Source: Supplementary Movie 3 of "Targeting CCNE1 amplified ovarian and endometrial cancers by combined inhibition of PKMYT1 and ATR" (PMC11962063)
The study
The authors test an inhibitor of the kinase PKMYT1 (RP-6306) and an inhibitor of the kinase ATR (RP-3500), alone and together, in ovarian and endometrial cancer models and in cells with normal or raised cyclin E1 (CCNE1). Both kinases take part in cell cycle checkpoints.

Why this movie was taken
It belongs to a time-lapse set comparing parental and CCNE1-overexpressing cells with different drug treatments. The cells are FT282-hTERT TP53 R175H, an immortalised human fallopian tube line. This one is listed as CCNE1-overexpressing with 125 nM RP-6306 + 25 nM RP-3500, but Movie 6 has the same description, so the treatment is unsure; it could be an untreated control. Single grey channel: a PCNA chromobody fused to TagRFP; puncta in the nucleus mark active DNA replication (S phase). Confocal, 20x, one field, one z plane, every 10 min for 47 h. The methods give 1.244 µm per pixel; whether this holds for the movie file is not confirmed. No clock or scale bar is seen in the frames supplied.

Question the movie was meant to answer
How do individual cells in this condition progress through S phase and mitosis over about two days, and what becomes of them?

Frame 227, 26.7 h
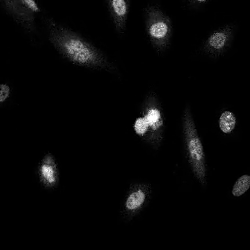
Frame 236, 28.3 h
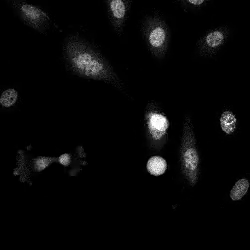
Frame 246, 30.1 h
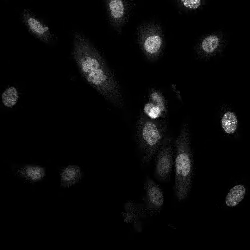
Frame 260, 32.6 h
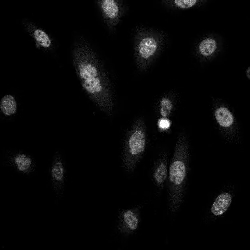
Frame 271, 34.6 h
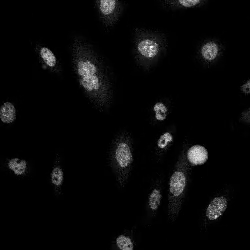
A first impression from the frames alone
The daughter that stayed rounded for hours finishes replication before its promptly spreading sister. Seen: one daughter stays a compact bright sphere until about 33 h, then spreads with a small ring-like or constricted nucleus; its sister spread earlier. Tracked by position, the slow daughter is the right-hand nucleus from about 38 h. By 45.6-45.9 h it has only a few bright marginal foci and is smooth by 47.0 h, while its sister is still full of puncta. Spreading to apparent S-phase end takes about 13 label hours (roughly 10 real hours by the notes' conversion). Inference: G1 progression may continue while the daughter is rounded and unattached, or the sisters inherited unequal CDK2, p21 or cyclin levels. Delayed spreading would then not set back the replication clock, unexpected for an adhesion-dependent G1.

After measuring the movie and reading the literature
Late-spreading daughter cell finishes copying DNA first
In the single division where one daughter cell stayed round about 2.7 hours longer than its sister, it still finished copying its DNA first, but its lead of about 1.5 hours is within the range seen in six other sister pairs, so no link is shown.

The test that would settle this, spreading delay against replication timing in many sister pairs, cannot be run: there is one such pair.

What is seen. One mother divided beside a flat neighbour and both daughters came to lie over it. One left and flattened about 2.4 h after division; the other stayed a compact bright ball for about 5.2 h. During frames 228-237 the cells overlap and cannot be told apart, but from frame 238, before either spread, they can be followed to the end without a swap. The late spreader reached the strong-foci stage of S phase first, kept a few marginal foci, and became smooth at about 46.3 h; its sister was still filled with foci at 47 h. The lead is at least 0.7 h as filmed and 1.5-1.7 h by curve fitting. The clock supplied is wrong: the file has 283 unique frames at 10 min, from frame 1.

What it means. In 6 of 6 other pairs, sisters ended S phase 0.5-2.8 h apart, and in 4 of 6 by 1.5 h or more. Only one of these is from the same movie; five are parental cells in Movie 1. The lead is thus within ordinary sister variation, and which sister leads may be chance.

The claim that rounding costs no time is not shown either. Both target daughters took longer from division to S-phase end (about 15.2 and over 15.8 h) than the one freely spreading pair completed here (about 12.5 and 14.6 h), and the 'prompt' sister was itself round for over two hours. This too is weak: another freely spread daughter was still in S phase about 14 h after division. S-phase onset is not resolved, and there is no CDK2, p21 or cyclin readout, so inheritance is untested. That the neighbour hindered attachment is inferred.

No second late-spreading daughter with a trackable sister was found in the other movies.

In print. Cycling N2A and CHO cells rounded by actin drugs in G1 enter S phase on time (PMC3535415), so the result is not unexpected. Sisters with different G1 lengths have been followed with a PCNA reporter (PMC5464964). The source paper uses these movies only to count mitoses begun in S phase (Fig. 5C). Healthy growth compared with Movie 6 suggests this is the untreated control, an inference.

Conclusion: a real, correctly tracked event in one pair, with an ordinary explanation and no demonstrated link.

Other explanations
(a) G1 advances while a cycling daughter is round: published for drug-rounded cells (PMC3535415). For: 1 of 1 late spreader was not slower than its sister. Against it being shown here: it ended S phase about 15.2 h after division, and its sister after more than 15.8 h, versus about 12.5 and 14.6 h in the only freely spreading pair finished in this movie, so a small delay to both is not excluded; n = 2 versus 2, so this is weak either way. Probability that it is true here 0.55; compatible with the best explanation. (b) Unequal CDK2, p21 or cyclin: no sensor, untested; 0.15 as main cause. (c) Early spreading slows the sister: 0.03. (d) Identity swap after frame 238: excluded (<0.02). Before 238 identity is unresolved but does not matter, since the claim starts from who is round at 242-262. (e) Focus change mimicking S-phase end: 0.03; nucleus stays sharp and rise-then-fall matches other cells. (f) A dying cell: excluded, it spread and replicated.

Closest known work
PMC3535415 (opened), nearest: N2A and CHO cells leaving mitosis were rounded in G1 by actin drugs; S-phase entry and the rate of G1 progression were unchanged, while quiescent cells needed an intact cytoskeleton. Same: rounding in G1 of cycling cells does not delay replication. Differs: drug-treated populations. Left as new: one undrugged, within-pair example in human tubal cells, without statistical weight. PMC5464964 (opened): PCNA reporter in RPE-1; granularity peaks at S-phase end, the measure used here; 68% of sisters in a short-G1 group differ in cyclin D1 kinetics and G1 length. Same: sister asynchrony by PCNA imaging. Differs: no spreading. Not opened, search hits only: PMC6122981 (CDK1 and adhesion), PMC7614879 (Ras and respreading). Resnitzky 1997, title only in a reference list: cyclin D1 but not cyclin E gives anchorage-independent cycling, so raised cyclin E should not be assumed to explain this.

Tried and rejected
Identity swap after 238 (rejected). Supplied time labels (rejected). Automatic pairing by birthplace gave many false pairs; Movie 2 candidates were left out as unverified. An earlier threshold gave 0 h for the closest Movie 1 pair; half-fall gives 0.5 h. Third main-movie pair: the daughter that can be followed is still in S phase at 47 h, about 14 h after division, so censored; this shows that slow cells are not limited to the target pair and weakens the idea that rounding delayed it. Search for further late-spreading daughters found no usable case.

